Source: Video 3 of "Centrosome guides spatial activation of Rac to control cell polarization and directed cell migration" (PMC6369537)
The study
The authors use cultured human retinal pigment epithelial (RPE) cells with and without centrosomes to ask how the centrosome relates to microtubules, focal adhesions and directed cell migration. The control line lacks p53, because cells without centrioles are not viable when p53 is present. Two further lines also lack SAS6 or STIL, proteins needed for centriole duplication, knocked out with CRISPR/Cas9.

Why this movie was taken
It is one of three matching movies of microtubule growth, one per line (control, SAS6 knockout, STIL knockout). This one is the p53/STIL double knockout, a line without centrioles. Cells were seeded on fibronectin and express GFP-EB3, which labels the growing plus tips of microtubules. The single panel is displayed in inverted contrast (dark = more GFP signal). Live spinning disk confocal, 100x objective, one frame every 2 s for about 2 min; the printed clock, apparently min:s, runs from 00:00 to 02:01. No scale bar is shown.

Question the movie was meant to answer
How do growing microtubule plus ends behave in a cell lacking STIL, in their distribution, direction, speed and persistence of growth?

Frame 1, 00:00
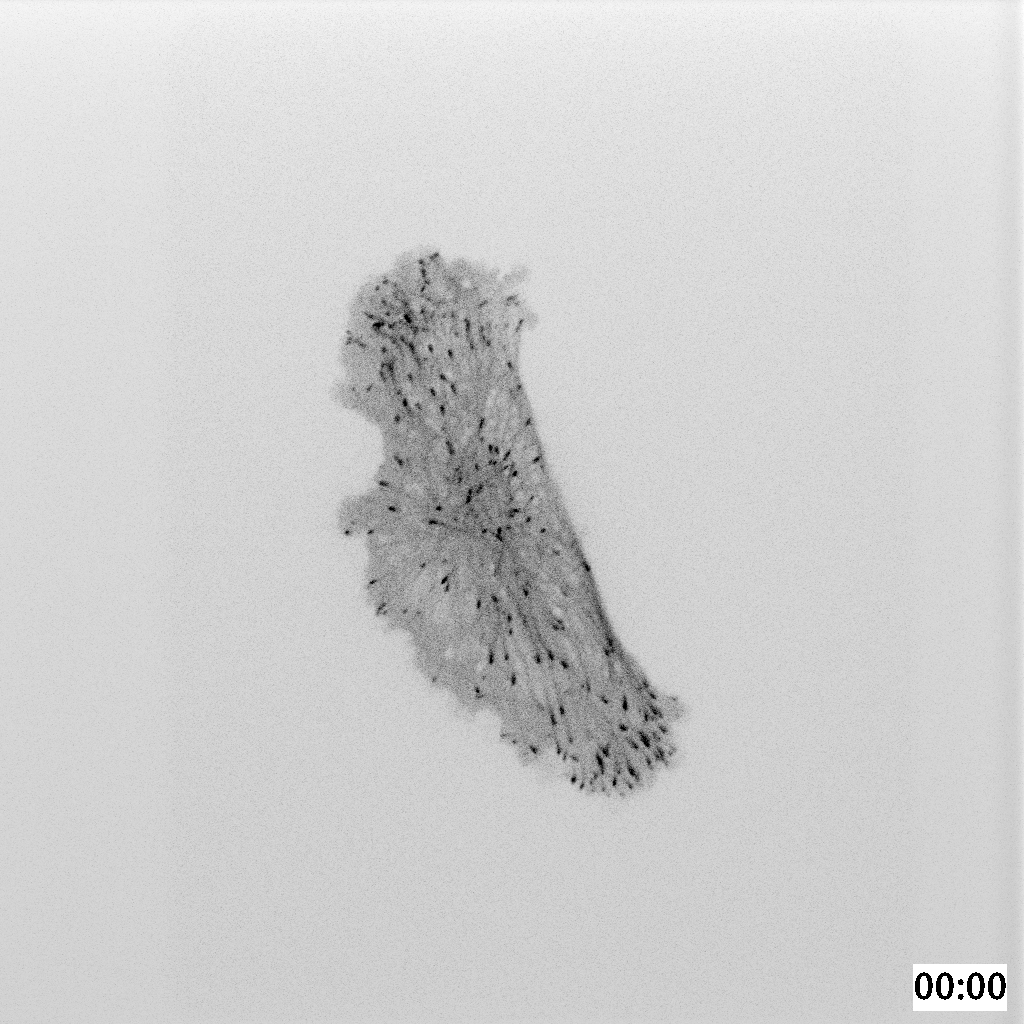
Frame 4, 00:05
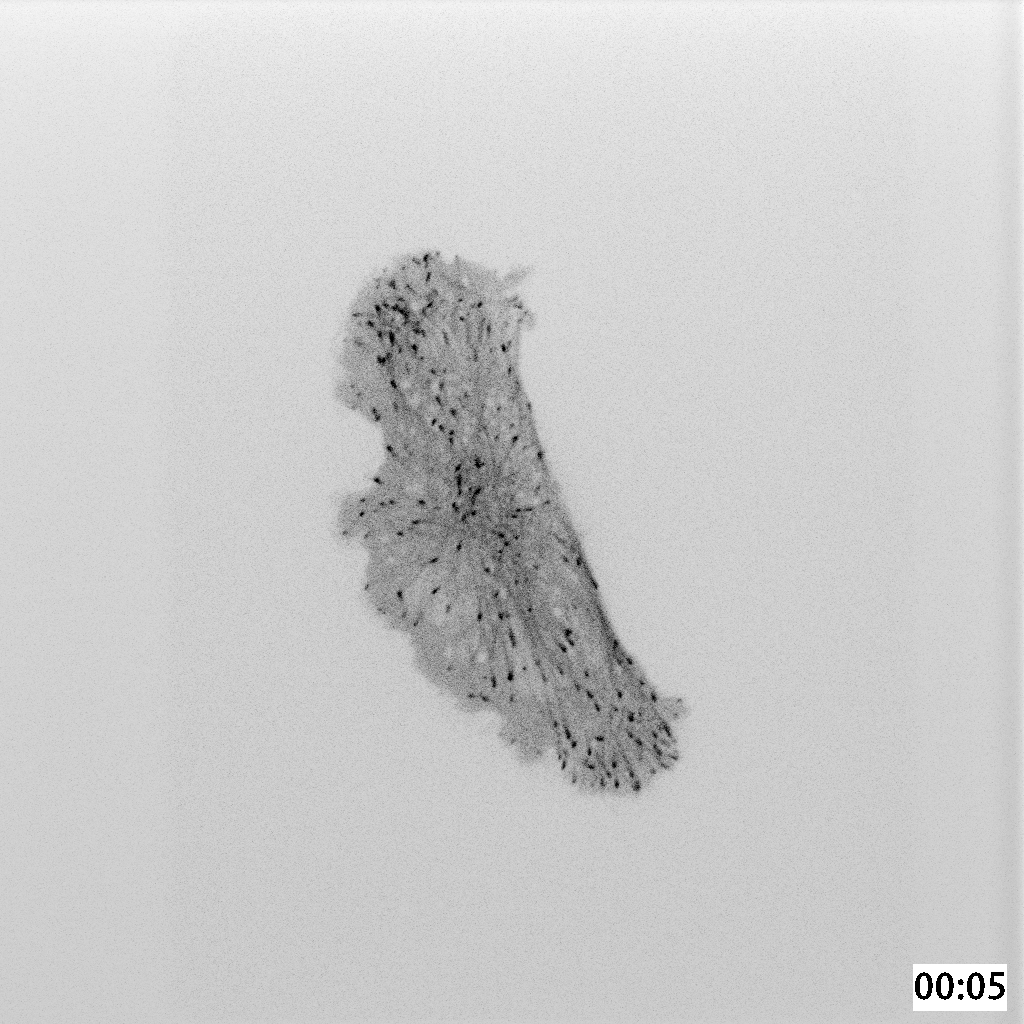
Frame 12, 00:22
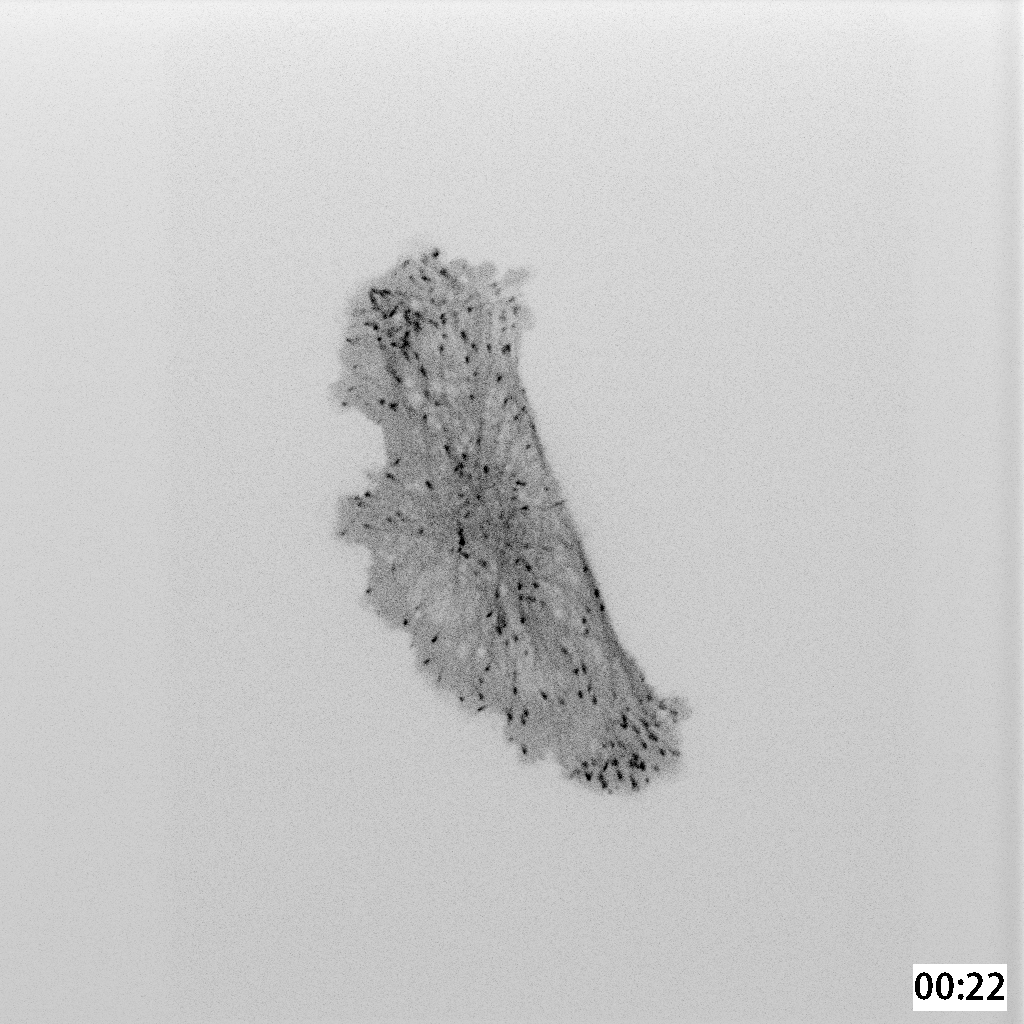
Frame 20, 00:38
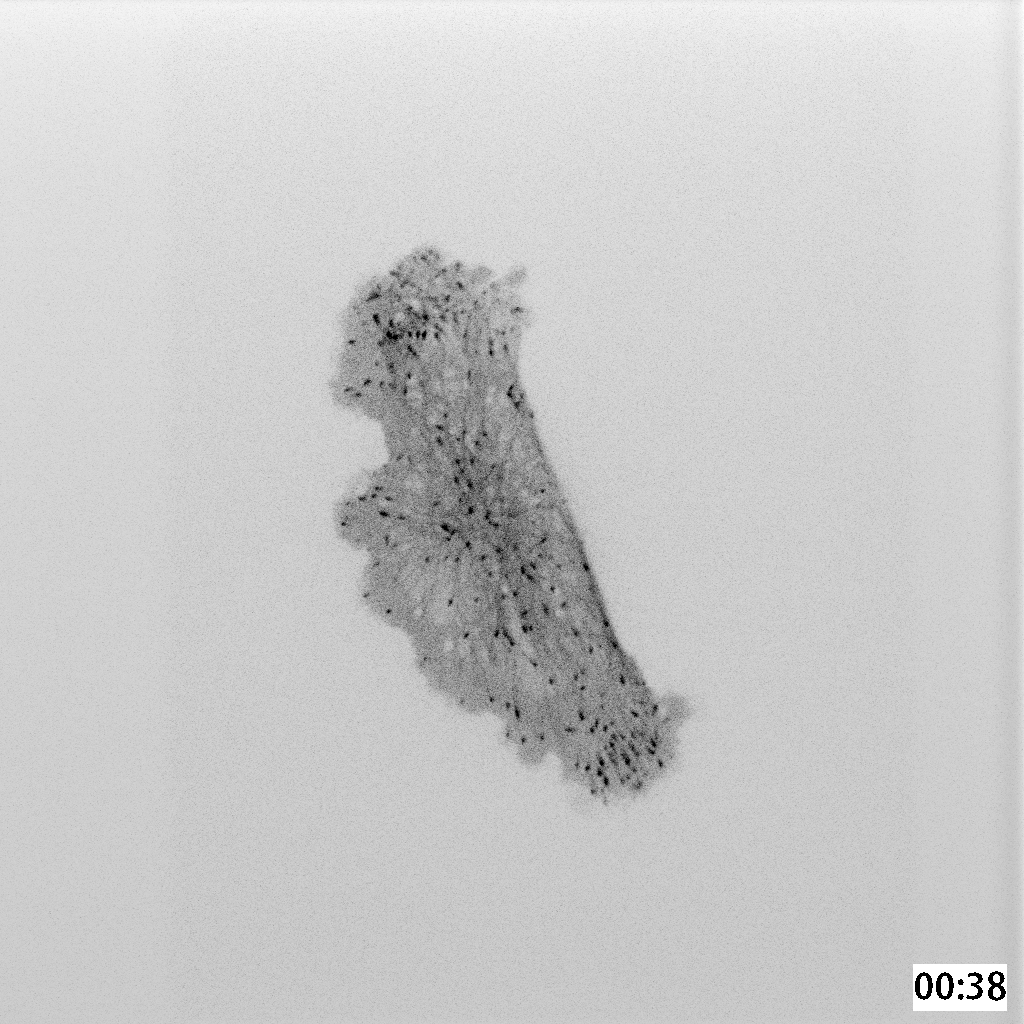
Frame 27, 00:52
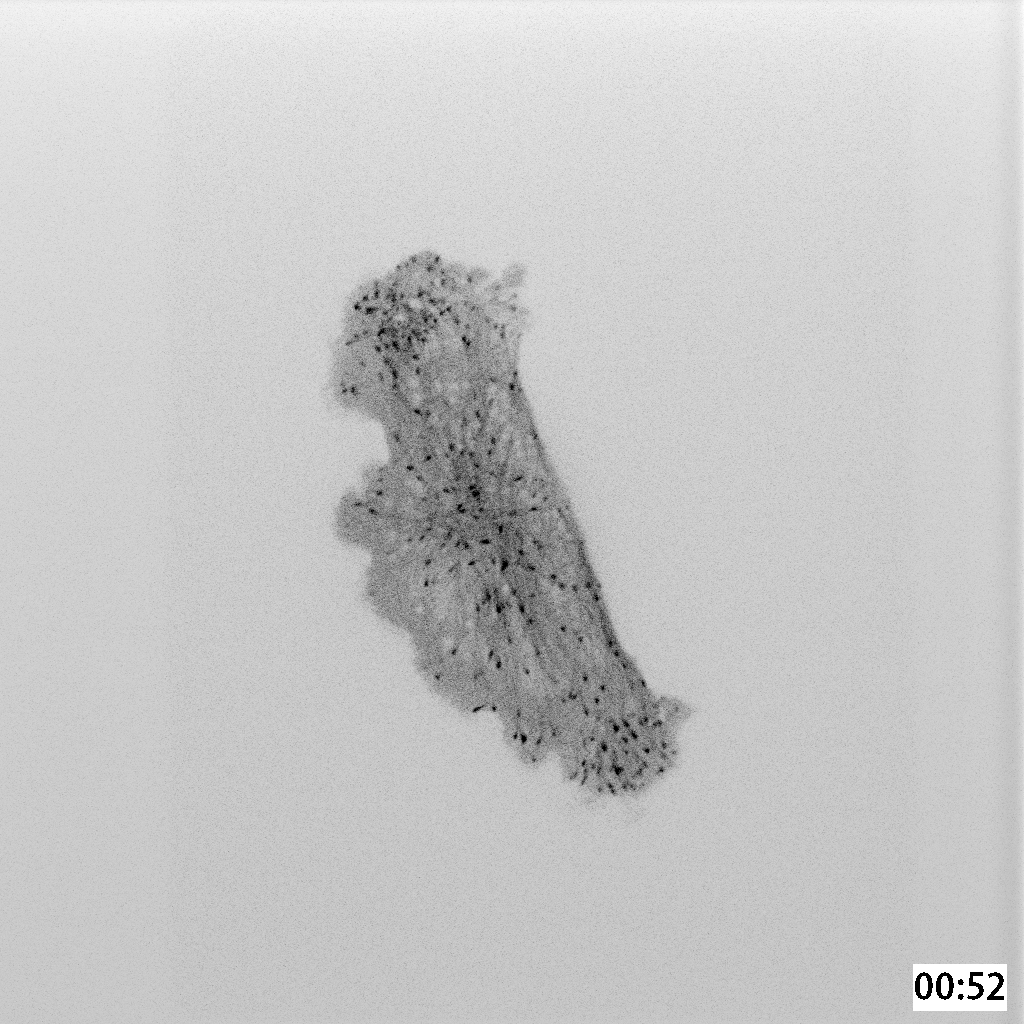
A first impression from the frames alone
Plus-end growth slows by about half in two minutes, and comets shorten with it. Seen and measured in my earlier notes: typical advance falls from about 5.0 to 2.2 pixels per 2 s, steadily and nearly everywhere. Comet length along the direction of travel falls while width stays the same. The control slows by only about a tenth and the SAS6 knockout by about a fifth. A cell-wide decline points to a global cause, such as light damage, cooling, less free tubulin or polymerase activity, or poor health of this cell. Inference: acentriolar or STIL-null cells might be more sensitive to imaging stress. Any speed averaged over a movie like this would mix real genotype effects with drift.

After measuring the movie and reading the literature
Microtubule growth nearly halves during two-minute movie
In the single STIL-lacking cell filmed (1 of 1), the growing ends of microtubules slow by about 43% over two minutes and their EB3 caps shorten and dim, far more than in the one control cell (10%) or one SAS6-knockout cell (17%), but the cause is untested and may be this cell's reaction to being imaged.

What could not be tested comes first. There is one cell per line, no light-dose series, no dark pause and no temperature record, so no cause can be shown from these files.

What is seen is firm. In the one STIL-null cell, the median advance of bright, straight EB3 tracks falls from 4.12 to 2.32 pixels per 2 s, a late-to-early ratio of 0.57 [0.52-0.65] across tracks. The one control cell gives 0.90 and the one SAS6 cell 0.83. Newly started tracks are slower too, 3.79 to 2.41, and dimming the early frames and adding noise does not imitate the fall. Tracker-free cross-correlation of the lower lobe drops from 9.5 to 4.1 pixels per 4 s while two control regions stay at 9-11. All five regions slow in the tracks, but the tip is thinly sampled and its cross-correlation is unclear.

Comets shorten from 6.5 to 5.4 pixels while width stays near 4, so defocus is unlikely. In camera-noise units comets lose 27% and cytoplasmic GFP-EB3 only 5%: less EB3 sits on the ends, and bleaching does not explain it. Growth speed and EB3 comet length are known to move together, and low nocodazole lowers both, so shortening supports the slowing and is not a second discovery.

Why it happens is inferred. All three cells drift the same way, and SAS6 comets also dim, which fits imaging stress of different severity. Blue light harms RPE1 cells in another assay, and reactive oxygen species can shorten EB1 comets. Against this, bleaching is slight, the cell does not retract, and the control barely changes. Cooling, less free tubulin, or a cell already in decline remain open; stage heating is described for adhesion imaging but not repeated for EB3. Sensitivity due to STIL loss rests on one cell, and the other acentriolar cell lies nearer the control.

The source paper pools comets over each 2-min movie from 10-14 cells per line and reports slower growth in both knockouts, about 9% for STIL by eye. Nothing is plotted against time. Drift in this movie is several times that effect, and the control drifts about as much as it. That does not overturn the pooled result, because drift in the remaining cells is unknown; comparing the first 20 s of every movie would test it. The likeliest cause is familiar, so the value is mainly a caution.

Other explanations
1. Cooling (about 0.17). FOR: growth depends on temperature (established knowledge), and 37 C stage control is written for paxillin TIRF but not repeated for EB3. AGAINST: the other two cells drift much less, though sessions are unknown. Cooling should prolong EB binding (inference), yet comets dim and shorten. No temperature record: untested.

2. Less available tubulin or polymerase, or a cell-state change unrelated to light (about 0.2). FOR: 30-50 nM nocodazole gives the same pair, 329 to 236 nm/s and comet length 1252 to 525 nm. AGAINST: no drug was given; tubulin is unmeasured; detections do not fall (306 to 387), though these include noise and contrast changes.

3. EB3 detaching first and slowing growth (may be part of the above). At matched speed STIL comets lose 6-11% of length and 11-20% of amplitude, but speeds shift within bins. Order is untested.

4. Artefact (about 0.05). Dimming and added noise do not reproduce the fall; width is constant; clock is regular; cross-correlation agrees.

5. A property of STIL loss (about 0.08, overlapping the main explanation). n=1, untestable here.

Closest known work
Nearest: PMC8606533 (opened). EB3 comet length follows growth velocity in cells; low nocodazole lowers both; cells with significant bleaching were discarded. Same: speed and length fall together. Differs: drug, not time under illumination.

PMC4102819 (opened): reactive oxygen species control EB1 at plus ends; a scavenger lengthens comets; vincristine shortens them and slows growth 30%. Differs: EB1, 6 h drug, no light.

PMC10620154 (opened): strong 488 nm light prolongs mitosis in RPE1 cells. Differs: mitosis over hours, not plus-end speed.

PMC8718804 (opened): blue light alters PC3 motility. Differs: no plus-end measurement in passages read.

PMC9917429 (opened): blue light slows growth when EB1 is engineered to be light-sensitive. Differs: engineered EB1.

PMC6369537 (source): time-pooled slower growth in both knockouts.

Left as new: only the size and time course in one STIL-null cell during an ordinary 2-min recording. Ten title-and-abstract searches found no such report; that is weak evidence of absence.

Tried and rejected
Against or unhelpful: whole-frame radial and global cross-correlation gave no clean speed because broad, slow structure dominates. Tip cross-correlation shows no clear slowing. Within-track deceleration has the right sign but is not distinguishable from zero (-0.022 per frame, SE 0.015, n=100), so whether individual microtubules slow, or later ones start slower, is unsettled; newly started tracks are slower. Lag-2 tracking is noisier but falls overall. Tracking of all detections is diluted by near-static spots, especially in SAS6. SAS6 also slows by up to 25% among its brightest comets, so the contrast with STIL depends on selection. Three SAS6 frames jump in background display. Pixel size, roughly 0.09-0.10 um from Fig 2C, is too uncertain for um/min.

